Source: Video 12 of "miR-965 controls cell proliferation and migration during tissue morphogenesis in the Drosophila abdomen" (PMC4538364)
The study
The authors ask what the microRNA miR-965 does in the histoblasts of Drosophila. These are small diploid progenitor cells that lie in nests among the large polyploid larval epidermal cells and form the adult abdominal epidermis during pupal life. They use mutants, a rescue allele, overexpression and live imaging of pupae.

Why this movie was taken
It is the overexpression test. A living pupa, collected at 0 hr APF (after puparium formation, white pre-pupal stage), expresses extra miR-965 in the histoblasts (esg-GAL4, UAS-nuclear GFP/UAS-miR-965). Green is GFP driven by esg-GAL4, which marks histoblasts; the caption calls it nuclear GFP. Larval epidermal cells are not labelled. Single panel; labels on the first frame mark the anterior (ADHN) and posterior (PDHN) dorsal histoblast nests; A (anterior) is at the top, P (posterior) at the bottom. Scale bar 50 µm. There are 61 frames; the printed clock runs from 00:00:00 to 10:00:00, read as hours:minutes:seconds, so about 10 min per frame if evenly spaced.

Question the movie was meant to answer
When miR-965 is overexpressed in histoblasts, what happens to the number, size, shape and position of the cells in each nest over the first hours of pupal development?

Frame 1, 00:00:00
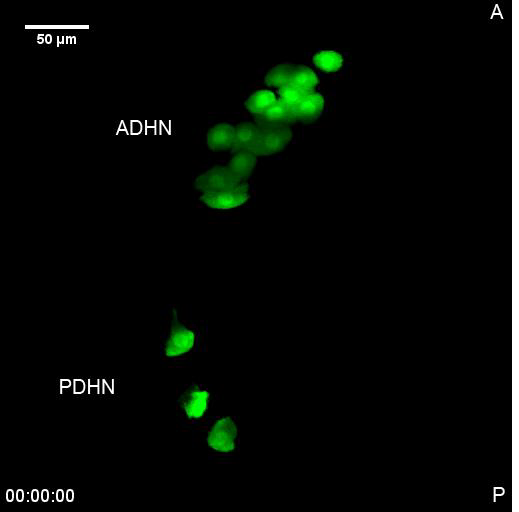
The histoblasts are the abdomen's reserve of imaginal cells, embedded in an epithelium of large polyploid larval epidermal cells that are unlabelled here and fill the dark surroundings. In normal animals they grow through larval life, arrested in G2. The ecdysone pulse at pupariation then triggers String/Cdc25, and the cells cleave in rapid, nearly synchronous rounds with little growth, so they become smaller and more numerous (PMC2672598). Later they spread and replace the larval cells, which are extruded. A microRNA dampens its target mRNAs, so extra miR-965 tests whether histoblasts can still follow this programme.

At the start, the cells look like undivided, larval-grown histoblasts: they are big, roughly 20 µm or more across, with one GFP-rich nucleus visible in many. GFP also fills the cytoplasm, so it outlines cell shape. I count about 13 cells in the anterior nest and three in the posterior nest. Normal nests hold 5–17 cells, about 15 in the anterior one (PMC11175506), so the posterior nest looks small. The nests are also loose: one anterior cell sits apart, and the posterior cells are separated from one another, one with a thin anterior process. Looseness alone need not come from miR-965, because normal nests can be split at this age (PMC8967408), and the study's own control has its posterior nest in two clusters. esg-GAL4 probably acted before pupariation and could have lowered posterior number, though weakly labelled cells could be missed.

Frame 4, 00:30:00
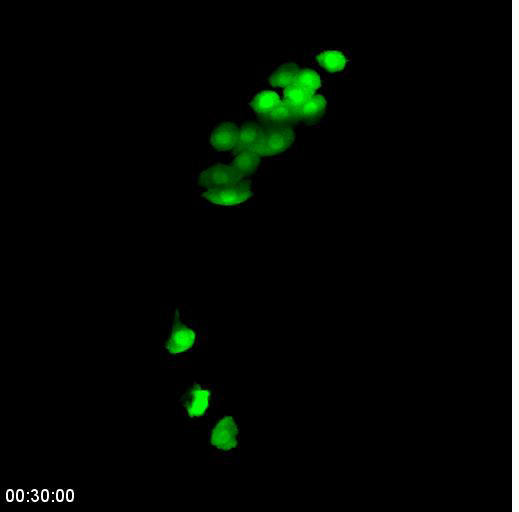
No histoblast divides or disappears over this half hour. About 13 cells remain in the anterior nest and three in the posterior nest. Where single nuclei can be made out, they still concentrate GFP, as expected in interphase; nuclear envelope breakdown at mitosis would let that GFP mix with the cytoplasm. In the study's control pupa, collected at the same 0 hr stage, several anterior cells have already mixed their nuclear GFP by 10–30 minutes. The quiet here is therefore an early hint of delay, but a weak one: other work puts the normal onset at 1–2 h (PMC2672598), and pupae collected at 0 hr can differ by that much.

The cells also hold their places. The anterior nest shifts by about 2–3 µm and the posterior cells by only 1–2 µm, with no change of neighbours, which fits movement of the pupa or epidermis rather than migration. The lone anterior cell stays apart, and the posterior cells remain separated, one keeping its thin process. The looseness is therefore stable for now. Some anterior cells look slightly rounder and more distinct, but a small focus change could explain that.

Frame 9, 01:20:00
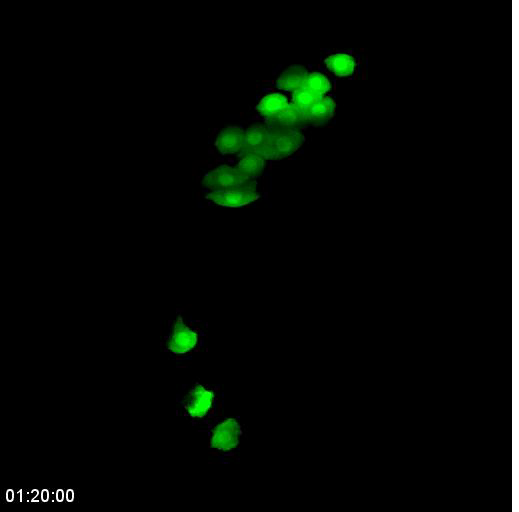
The histoblasts remain undivided at 80 minutes. I still count about 13 cells in the anterior nest and three in the posterior nest, all large, and the nuclei that can be resolved are single and GFP-rich. A mitosis could fall between samples, but it would leave two smaller daughters, and none appear. At the same clock time the control pupa's anterior nest is in its first round, with mitotic cells next to small new daughter nuclei. These cells are therefore already behind that animal, although normal onset elsewhere is 1–2 h (PMC2672598), so a slightly younger pupa could still explain it.

The clearest change is in the most anterior posterior-nest cell. Its thin process shortens by a few micrometres and broadens at the base while the cell body stays in place, probably by actomyosin-driven retraction or loss of an attachment. It gains no contact with its neighbours.

The anterior nest drifts about 5–6 µm sideways with its cells keeping their order, while the posterior cells barely move. The shift is therefore not uniform between nests; the surrounding larval epithelium is probably deforming or rotating slightly and carrying the cells, rather than the histoblasts migrating.

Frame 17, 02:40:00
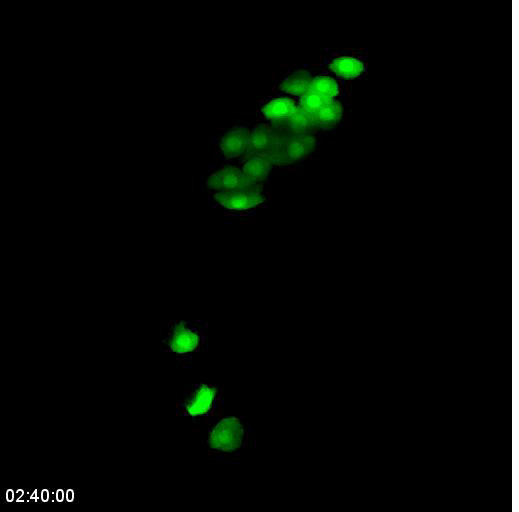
The histoblasts still do not divide, 2 h 40 min into the recording. About 13 anterior and three posterior cells remain, and the resolvable nuclei stay single and GFP-rich, with no smaller daughters. Normal histoblasts begin cleaving at 1–2 h (PMC2672598), and the study's control anterior nest has by now almost finished its first round. The silence is therefore a real delay relative to that animal, as expected if extra miR-965 holds cells in G2, although this is one pupa against one.

Individual cells do remodel. The lone anterior cell gradually changes from rounded to a spindle shape with pointed ends. In the middle of the anterior nest, a large cell extends outward and its nucleus moves several micrometres away from its neighbour's, leaving dimmer, probably thinner cytoplasm between them. Cytoskeletal pulling or stretch from larval neighbours could do this. The most anterior posterior-nest cell retracts its process further, to a stub, still without contacting a neighbour.

The anterior nest again drifts a few micrometres with its order intact, while the posterior cells barely move, consistent with passive carriage.

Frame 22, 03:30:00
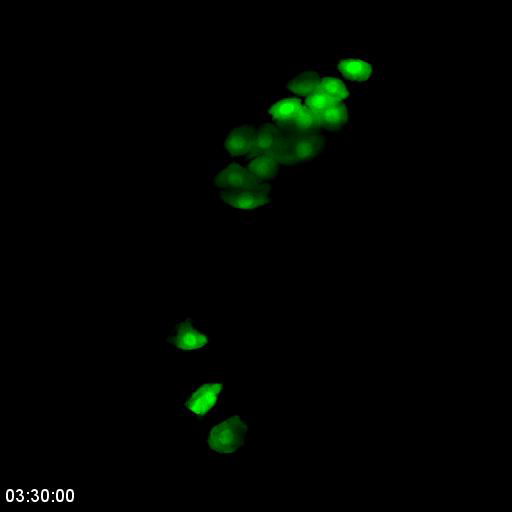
The histoblasts remain undivided at 3 h 30 min: about 13 anterior and three posterior cells, still large, with single GFP-rich nuclei wherever they resolve. The study's control anterior nest has doubled by now and is entering its second round, so these cells are at least one cycle behind. Delayed or blocked G2 exit fits, though nothing here reports String or the G2 state directly.

The posterior cells keep remodelling their edges. The most anterior one spreads into a triangle, keeping a short anterior point and extending lateral corners, and the middle one lengthens as an anterior corner grows out. The last also becomes more pointed anteriorly. Local protrusion or pulling by larval neighbours could do this; none gains a visible histoblast contact. The lone anterior cell blunts one tip, so its spindle shape now looks like fluctuation, not progressive elongation.

The anterior nest shifts sideways about 5 µm, mostly in the last 20 minutes, its order intact. The posterior cells move the same way, progressively less toward the rear, so the epithelium or pupa is probably shearing or rotating slightly and carrying them.

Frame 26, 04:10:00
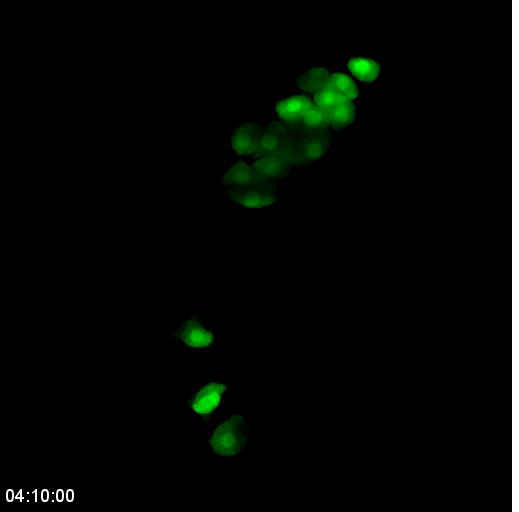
The histoblasts have still not divided at 4 h 10 min. About 13 anterior and three posterior cells persist, large, with single GFP-rich nuclei wherever they resolve. In the study's control pupa, many anterior cells are by now mixing their GFP for a second mitosis. That comparison makes delayed or blocked G2 exit the likeliest reading, with extra miR-965 the probable cause, although pupa-to-pupa staging remains untested here.

A few cells change shape. The lone anterior cell shortens and rounds, and the weakly labelled cell at the front of the main nest loses its tapered outline. This is probably relaxing or redistributed tension; their interiors show no sign of the GFP mixing expected at mitotic entry. The most anterior posterior cell draws in its lateral corners a little, while the last tapers more toward the anterior. None gains a new histoblast contact.

The anterior nest keeps drifting about 5 µm sideways with its order intact. The posterior cells follow by progressively smaller amounts toward the rear, which again favours passive carriage by a slightly rotating or shearing epithelium or pupa over migration.

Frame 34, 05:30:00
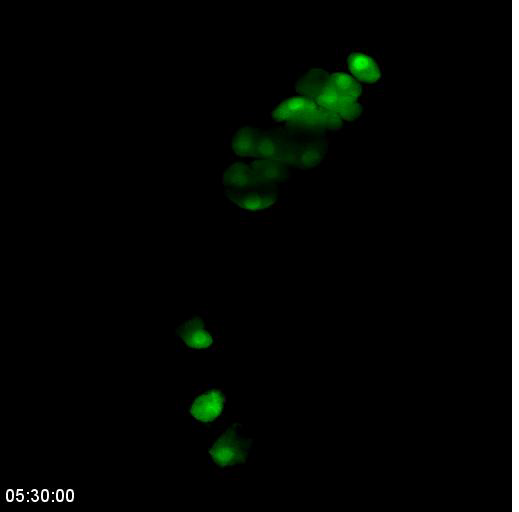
The anterior nest has probably begun its cleavage programme. In a large cell at the rear flank of the brightly labelled group, the GFP-rich nucleus fades into the cytoplasm by about 05:00, as expected when the nuclear envelope breaks down. By 05:20 two smaller lobes with a cleft between them occupy its place. Overlap could mimic this, and daughter nuclei are not yet resolved, but the sequence fits one division, raising the nest to about 14 cells. The adjoining cell has now also lost its distinct nucleus and may be following. Extra miR-965 therefore probably does not abolish G2 exit here. It is late, however: the study's control anterior nest starts its first round within the first hour and has passed a second by about this time.

The three posterior cells remain undivided. The middle one rounds up but keeps an off-centre GFP-rich patch, so it is probably relaxing rather than entering mitosis. It moves about 6 µm rearward and the last cell about 10 µm, while the first hardly moves, so their spacing widens, probably through stretching of the larval epithelium.

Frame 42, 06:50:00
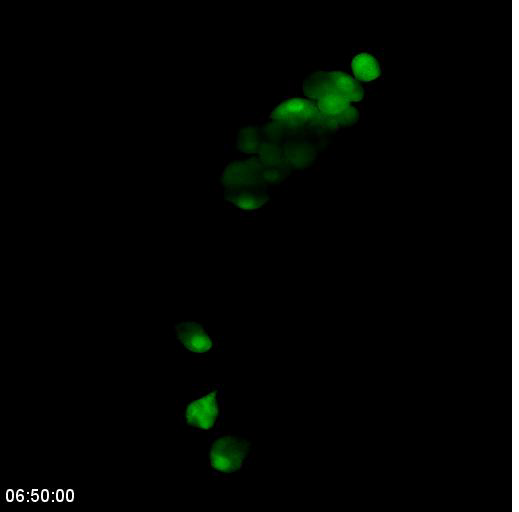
A cluster of anterior histoblasts now enters mitosis, so the late cleavage programme becomes clear. The cell at the centre of the bright group loses its nucleus by 06:30, as its GFP mixes into the cytoplasm, and rounds up. One of the dim cells in the middle of the nest also loses its nucleus about then. Between 06:40 and 06:50 three more lose nuclear contrast together, as expected at nuclear envelope breakdown: the lone anterior cell, a large dim cell at the nest's flank, and one near its rear. Focus is unlikely to explain this, because the rearmost cell and a small neighbour keep sharp nuclei beside them. No separated daughters can be counted yet from these cells. The two lobes noted at 05:20 still lack resolvable nuclei, so that division remains unconfirmed.

In the posterior nest there are still three cells. The middle one keeps a bright patch until about 06:20, then becomes mottled and angular with an anterior point by 06:50. Mitotic entry, flattening or stress would each fit, and no fragmentation shows. The last cell loses its processes and rounds, while the first smooths to an oval; both keep a GFP-rich nucleus, so this is edge retraction rather than division.

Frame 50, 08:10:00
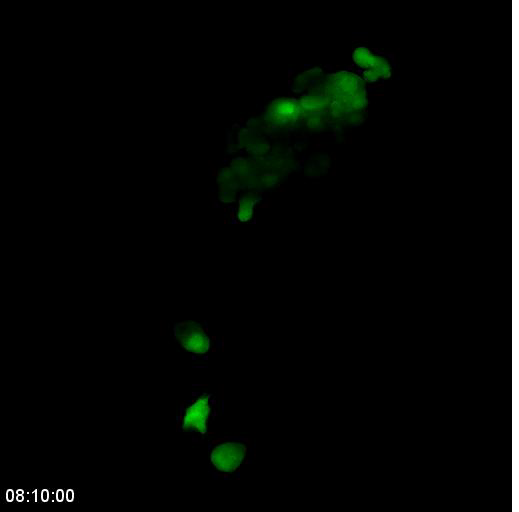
The anterior nest is now cleaving: several large histoblasts give way to smaller ones, so extra miR-965 does not abolish G2 exit here. The rounded cell at the centre of the bright group splits across a clear cleft by 07:00, and more small lobes appear around it by 07:20. Among the dim cells, the one near the rear puts out a smaller partner by 07:20, and the large flank cell lengthens into two by 07:30, its outer product then standing slightly apart from the nest. Overlap prevents a full count.

The lone anterior cell stays round with mixed GFP until 07:30, then separates by 07:40 into a compact lobe and a ragged, lobed partner. It takes about 50 minutes from apparent envelope breakdown to cleavage, against roughly 30–40 for its neighbours, and the irregular products could reflect faulty cytokinesis, blebbing or rapid spreading. The rearmost anterior cell loses nuclear contrast by about 07:30, then narrows to a short rod joined to a fainter part by 08:10, probably dividing with one daughter overlapped.

The posterior nest still has three cells. The middle one shrinks and turns concave while a brighter centre slowly returns, so it has not divided; changing thickness or an aborted mitosis could do this. The last loses nuclear contrast at 08:10, possibly entering mitosis, while the first keeps its nucleus.

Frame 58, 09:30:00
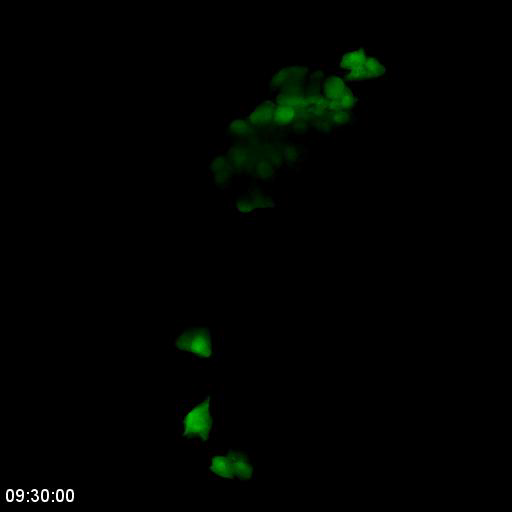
Histoblasts are now completing divisions in both nests, but out of step. The last posterior cell rounds by 08:20, separates into two lobes by 08:40, and its daughters then flatten against each other, each with a brighter centre that is probably a re-formed nucleus. The posterior nest thus has four cells, and the loss of nuclear contrast at 08:10 was mitotic entry. In the anterior nest, the brightest cell keeps its nucleus until about 08:40, rounds as GFP mixes into the cytoplasm by 08:50, and gives two smaller cells by 09:20. A large neighbour also rounds, then yields smaller profiles, probably dividing too.

The lone anterior cell's products flatten and stay apposed, favouring division over blebbing. The rearmost anterior cell becomes a bright lobe with a flatter partner at its side by 08:40–09:00, which fits two daughters, and both then dim.

The first posterior cell still has one nucleus. The middle one, its bright centre back, re-expands with sharp points, which argues against degeneration. Extra miR-965 is thus compatible with cleavage, and most anterior cells have now probably divided once. That single round has been spread over more than four hours. In the study's control pupa, most anterior cells pass the first round within about two and a half hours and the nest holds about 90 or more small nuclei by 09:00, so G2 exit here is probably slowed.

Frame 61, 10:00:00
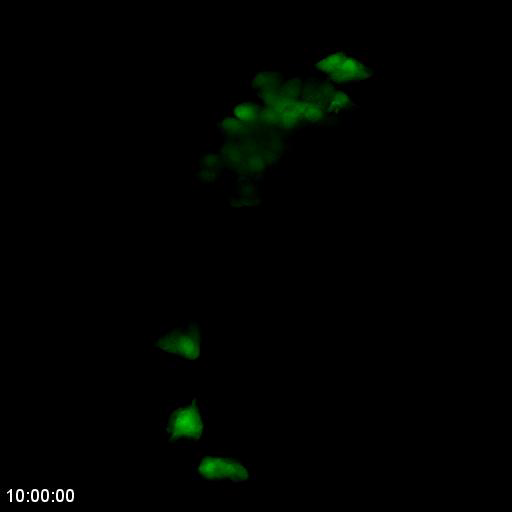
The histoblasts are settling back into interphase after their first visible cleavages. The lone anterior cell's daughters flatten into a joint spindle with two GFP-rich centres, so nuclei have probably re-formed. The last posterior pair also flattens until its cleft is hard to see. In the anterior nest, a large rounded cell near the lone pair loses its compact profile by 09:40, having divided, flattened or left focus. At the opposite flank, one daughter of the brightest cell brightens by 09:50, most simply a nucleus re-forming or coming into focus, not a new mitosis. A few sharp bright specks appear at the flank beneath the lone pair, possibly blebs or a fragmenting cell. The rearmost anterior pair dims into two faint profiles. Both nests shift together by about 7–11 µm, so the whole pupa or epidermis moved.

The middle posterior cell rounds out around one bright, nucleus-like centre without dividing, so it has survived; the first extends points around its single nucleus.

After ten hours, three posterior histoblasts have become only four and remain mostly scattered. Normal nests complete about three fast rounds by 8–10 h (PMC2672598, PMC8967408), and the study's control posterior nest reaches about 25 cells by 09:00. Extra miR-965 therefore probably delays or limits G2 exit, plausibly by lowering String/Cdc25, which this movie does not report.

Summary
Histoblasts are diploid cells held in G2 among larval epidermal cells. In normal pupae, ecdysone induces String/Cdc25 and releases them into fast, size-reducing cleavages from 1–2 h (PMC2672598). Here, with extra miR-965, about 13 anterior and three posterior cells were visible at 00:00, large and loosely arranged, and none visibly divided through 04:10. By that time the study's control anterior nest was entering its second round.

A probable first anterior division came at 05:00–05:20. At 06:30–06:50 about five anterior cells, including the lone one, let nuclear GFP spread into the cytoplasm, as at envelope breakdown. Clear cleavages followed from 07:00, and the lone cell split by 07:40. The last posterior cell divided at 08:10–08:40, and the brightest anterior cell by 09:20. Daughters then flattened, and some regained GFP-rich nuclei.

At 10:00 the first and middle posterior cells remained undivided. Posterior cells extended and withdrew short processes, but the original three made no visible histoblast contacts. Nest shifts look mainly passive, carried by surrounding tissue.

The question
The movie answers this largely by comparison. Posterior number rises only from three to four (00:00 against 10:00), and these cells stay large apart from the divided pair. Most anterior cells probably divide once and become smaller (04:10 against 09:30), but overlap and dimming prevent a final count. The control anterior nest goes from roughly 17 cells to about 90 or more small nuclei by 09:00, and its posterior nest reaches about 25. Shapes change from rounded or tapered to rounded at division, then flattened or pointed. Both nests stay near their starting regions, with no sustained migration or clear spreading.

Extra miR-965 therefore does not abolish division. Its first round is hours late and drawn out, which suggests that it delays or limits G2 exit, plausibly through String. One pupa per genotype and no target readout leave the mechanism an inference.

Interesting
1. The middle posterior cell lost its bright centre at about 06:30–07:40, became angular, then regained a nucleus-like centre from about 08:10 without dividing. This could be abortive mitosis and return to interphase, or merely changing thickness or focus. Confidence is low. Histone-RFP, a nuclear-envelope marker and DNA measurement would distinguish these, and restored String would test its role.

2. First mitoses in the same pupa were spread over more than four hours, against about two and a half in the control's anterior nest, and some cells never divided. Differences in miR-965 dose, ecdysone response or contact with neighbours could set the timing. I am confident of the asynchrony, not its cause. A miR-965 sensor and String reporter with single-cell tracking in both genotypes would test this.

3. The anterior nest moved sideways by about 25 µm through 04:10 and nearly 30 µm by 04:40, then moved roughly 15 µm back, mostly after 09:00, while the posterior cells spread about 20 µm further apart along the nest. In the last 20 minutes both nests shifted together, which supports pupal or epidermal movement. I am moderately confident that the movement is passive. Labelling larval membranes and cuticle landmarks would separate carriage from crawling.

